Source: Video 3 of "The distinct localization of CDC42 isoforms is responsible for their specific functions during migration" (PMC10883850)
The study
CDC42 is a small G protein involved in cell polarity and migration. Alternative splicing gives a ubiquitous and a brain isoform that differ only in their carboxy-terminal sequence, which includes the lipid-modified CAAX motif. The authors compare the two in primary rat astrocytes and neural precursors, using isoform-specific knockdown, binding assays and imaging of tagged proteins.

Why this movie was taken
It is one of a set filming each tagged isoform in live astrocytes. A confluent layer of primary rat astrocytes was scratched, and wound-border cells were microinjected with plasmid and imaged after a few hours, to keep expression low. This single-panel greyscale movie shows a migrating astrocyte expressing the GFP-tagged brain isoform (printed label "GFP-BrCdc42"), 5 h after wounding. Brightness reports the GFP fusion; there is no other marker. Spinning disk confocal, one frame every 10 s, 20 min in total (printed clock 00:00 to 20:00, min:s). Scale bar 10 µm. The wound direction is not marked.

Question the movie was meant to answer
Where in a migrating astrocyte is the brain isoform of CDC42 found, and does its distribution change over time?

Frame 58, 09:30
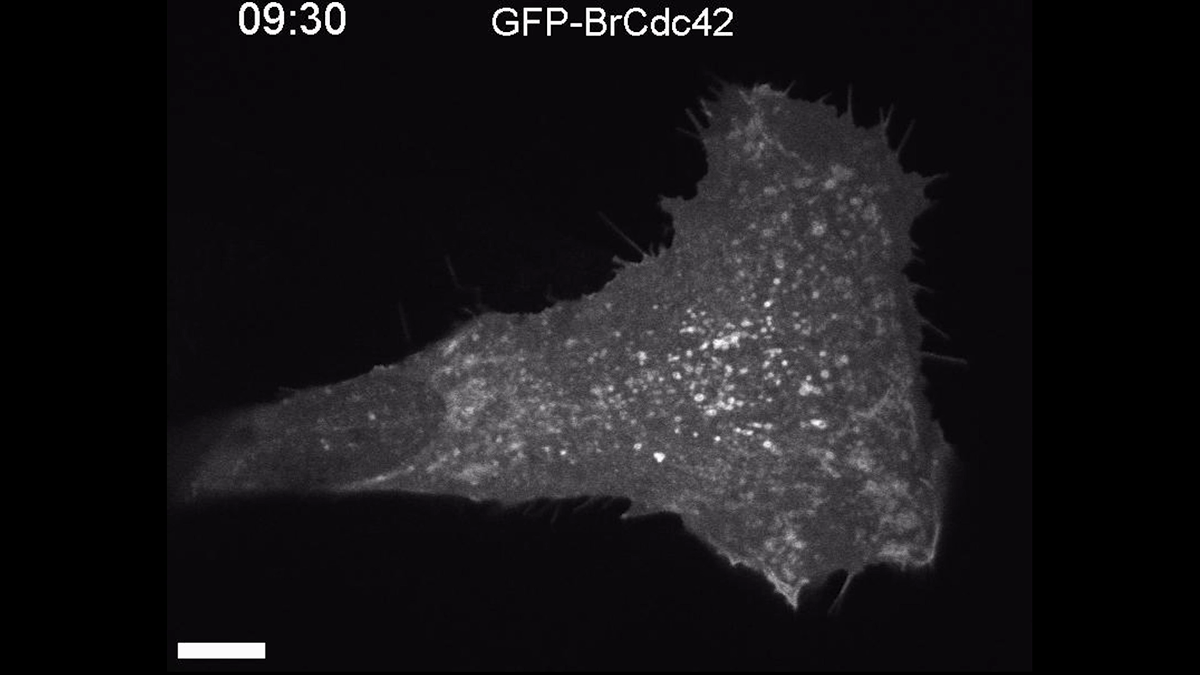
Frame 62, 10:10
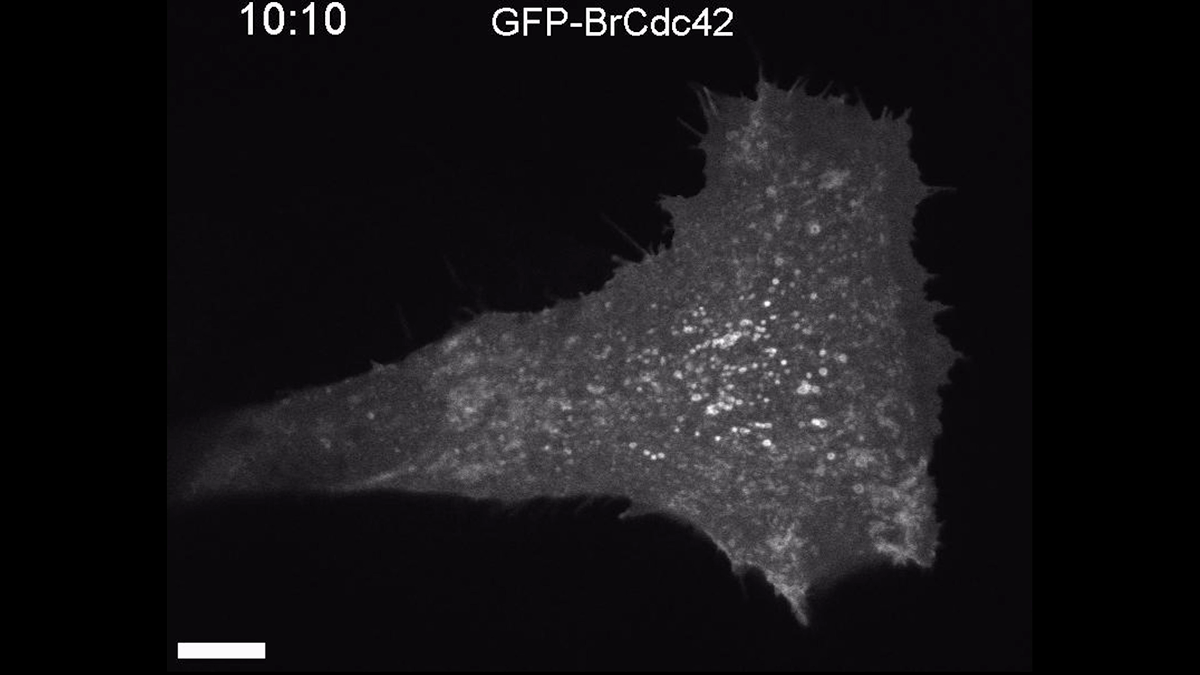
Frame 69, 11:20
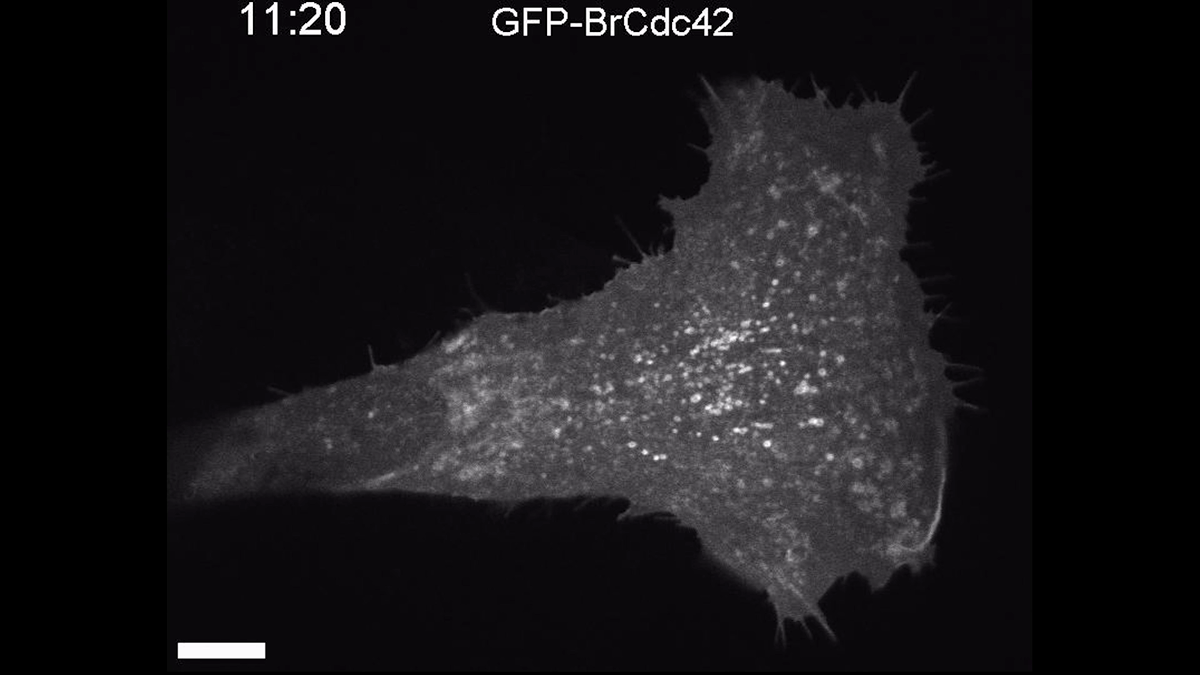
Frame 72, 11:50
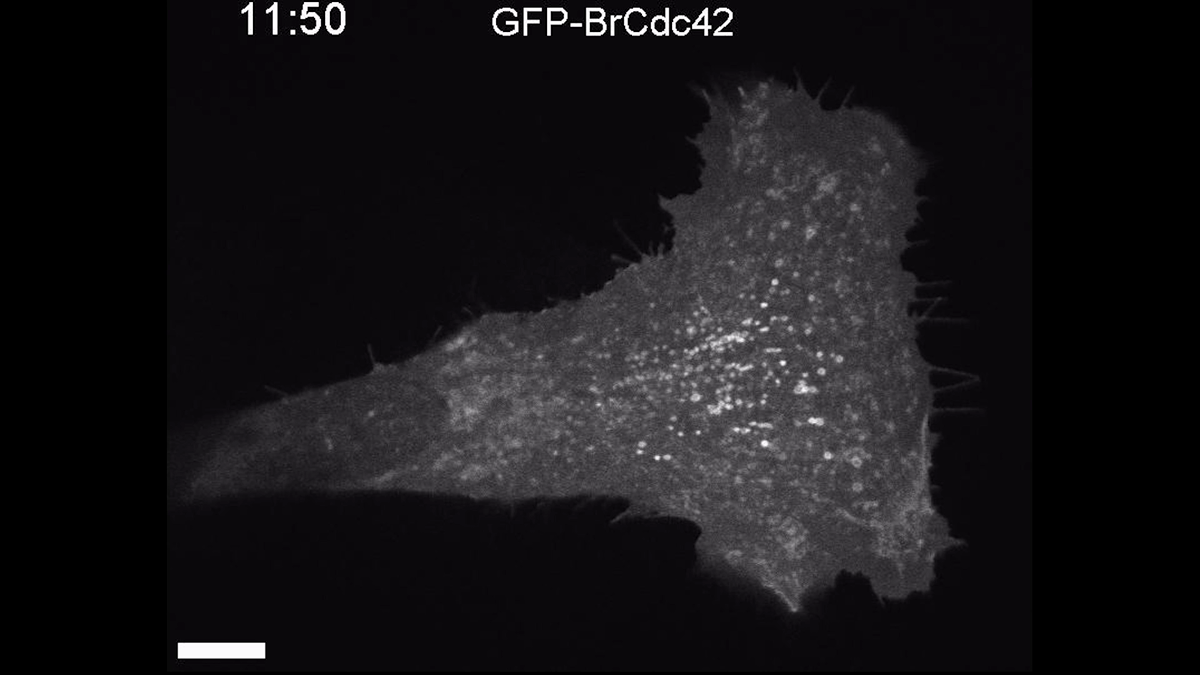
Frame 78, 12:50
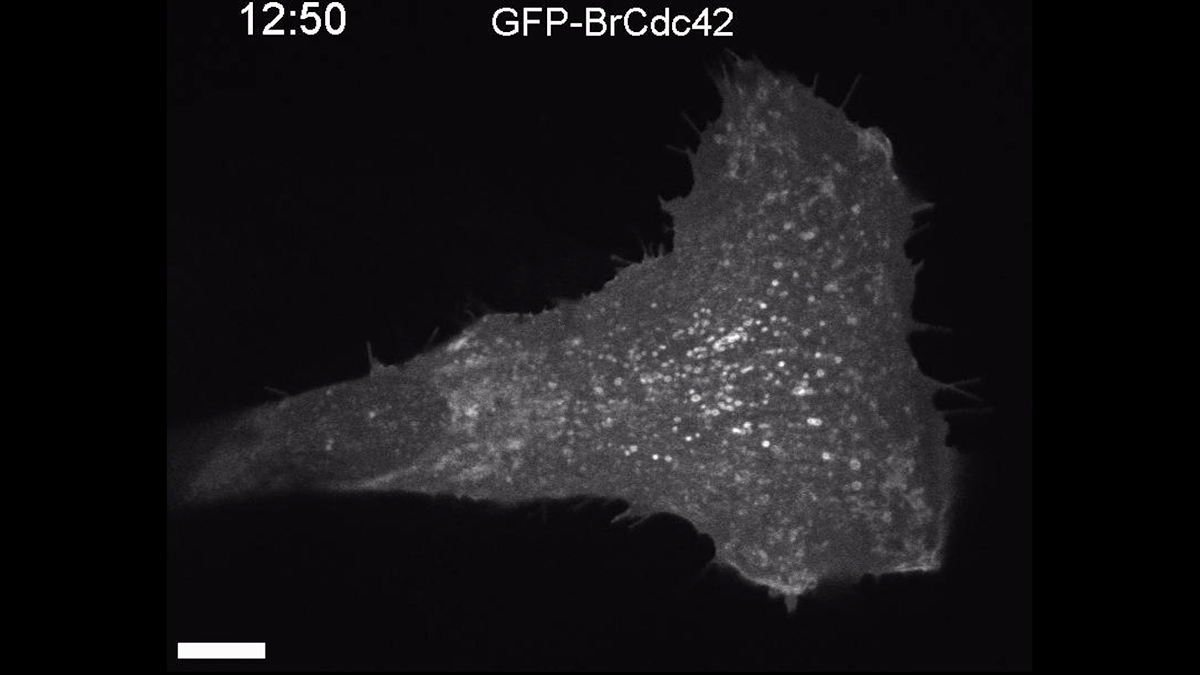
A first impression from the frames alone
Rings that emerge where the corner mesh clears last more than 9 min, move inward and become brighter: a candidate newborn macropinosome lineage. Seen: blurred ring-like profiles lie in the collapsed mesh at 09:30. Separate dim rings about 1 µm wide stand there at 10:10-10:50 as the mesh disperses. Rings in matching positions can be followed through the sampled frames to 20:00, ending a few micrometres further inward. By 18:50-20:00 they are clearly brighter than at 10:50. Inference: mesh and rings may be linked, with a few large carriers sealing inside collapsed ruffles and then gaining BrCdc42 on their limiting membrane. This is the best candidate in the movie for uptake from the edge, which the notes left unsupported. Alternatives: older vesicles hidden by the mesh, or rings moving into better focus as they enter thicker cytoplasm. No sealing event is seen.

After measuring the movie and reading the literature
Old edge vesicles shrink and brighten, drifting inward
In one crawling astrocyte, two small hollow vesicles coated with brain-type CDC42 drift inward for ten minutes, shrink and brighten, but they were already there before the membrane mesh cleared, so their formation at the cell edge was not seen.

The brain form of CDC42 sits on endocytic vesicles behind the front of a migrating astrocyte. The first reader suggested that rings emerging from a collapsed ruffle at about 09:30 are newborn macropinosomes that move inward and gain BrCdc42. The decisive tests of uptake, identity and focus (dextran, markers, z-stacks) cannot be run on this movie. What follows concerns two rings in one cell.

Both rings are real and continuous from 10:00 to 20:00, very probably from 08:10. A third profile does not persist. They travel 3.2 and 2.7 µm inward, but a bright neighbour moves 2.8 µm and front vesicles generally drift rearward while the perinuclear region stays put, so they are carried along.

Birth at 09:30 is not supported: 2 of 2 rings are in place by 08:10, and rings stand at matching positions inside earlier mesh from about 05:00-06:10. That longer trace is weaker: scores reach the 95th percentile of null tracks for frames 42-31, but the lower ring falls short across the blurred gap, and the upper ring before frame 31 is not significant. The clearing mesh uncovered the rings; an earlier, unseen edge origin remains possible.

Brightening is real but mixed. Measured on aligned frames in a way that ignores touching bodies, rim contrast rises 2.2-fold (upper) and 1.5-fold (lower), and both shrink. Up to frame 100 the upper ring mainly compacts: radius falls 15%, total rises only 10%. Afterwards its total rises 1.56-fold at steady size. The lower ring does the reverse: its total rises 1.44-fold at steady size, then mostly falls back as it shrinks. A third, neighbouring vesicle turns from ring to dot with nearly unchanged total. So compaction alone is too simple, and lasting gain is seen in 1 of 2.

The cause of the gain is untested. Small bright bodies touch both rings, suggesting fusion or loading, but overlap or an axial shift could mimic it. Against a rule: 24 front vesicles have a median ratio of 0.96, inward travel does not predict brightening, 3 of 4 tracks in a census of hollow vesicles lost signal, and second-moment widths of the two rings fall only 2-4%. One edge ring in another GFP-BrCdc42 movie gained 27%.

The source paper places CDC42b on EEA1 vesicles and macropinosomes and ties it to dextran uptake, without tracking any vesicle. Inward-moving, contracting macropinosomes are established. What is new is small: brain CDC42 stays on two such rings as they shrink, and rises lastingly on one.

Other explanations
1. Birth by sealing of the ruffle at about 08:00-09:30. For: position; macropinosomes carry CDC42b in the paper. Against: rings already in place in 2 of 2, no sealing seen. About 8%. Birth from an earlier, unseen edge uptake: about 40%, untestable here.
2. BrCdc42 gain on the membrane (loading, or fusion with small carriers). For: totals rise in 2 of 2 while radius is steady; U's late gain survives sector-median measurement; small bright bodies touch both rings, with a step in U at frames 107-108. Against: L's gain mostly reverses; overlap in projection looks like docking; population median ratio is 0.96 with a 95% of 1.78, so U is in the upper tail, not outside it, and was picked for brightening. About 45% for U, 20% for L as a lasting gain.
3. Focus or axial shift. For: single plane; L's rise and fall fit it. Against: inward travel does not predict brightening among 24 front vesicles (rho -0.08, p 0.71); U's background falls from 89 to 70, though partly because mesh clears. About 25% as main cause in U, 40% in L.
4. Compaction alone: about 10%, contradicted as above.
5. Mis-linked rings: under 3% after frame 61, about 10% for 50-60, about 35% before 43.

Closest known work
Nearest: PMC4179697 (review; opened, passages): macropinosomes move centripetally while contracting and acquiring late markers, and early ones fuse homotypically. Same course; differs in cells and markers, and identity here is unproven. New after it: only that in one astrocyte, 2 rings keep GFP-BrCdc42 while shrinking and 1 gains lasting signal.
PMC10883850 (source; opened): same protein, cells and vesicles; no time course.
PMC9203271 (opened, passages): macrophage macropinosomes shrink to 20% volume in 15 min; luminal dye, not a membrane GTPase.
PMC4712783 (opened, passages): Cdc42/GRAF1 carriers, clusters of 20-60 nm membranes; different size.
PMC8590015, PMC9772827 (search abstract only): Phafin2 on macropinosomes moving inward; brain Cdc42 in axon formation.

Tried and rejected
- Birth at 09:30: rejected, 2 of 2 in place earlier.
- Self-directed inward transport: rejected, shared drift.
- Bleaching or saturation: rejected.
- Compaction alone (my first reading): narrowed after checks.
- Touching satellites alone explain U's gain: not enough; sector-median total still rises x1.7-1.9. Mesh-raised early background explains part (x1.5 with fixed background).
- General front-vesicle brightening: none; 24 front vesicles median 0.96.
- Automated census: 4 hollow-at-start tracks in V3 (one is L). Core/rim rose strongly in 2 of 4; totals fell in 3 of 4 (median x0.80), which speaks against gain as a rule. The V1 arm crashed with no qualifying tracks; not evidence.
- First radius script gave NaN; not used.

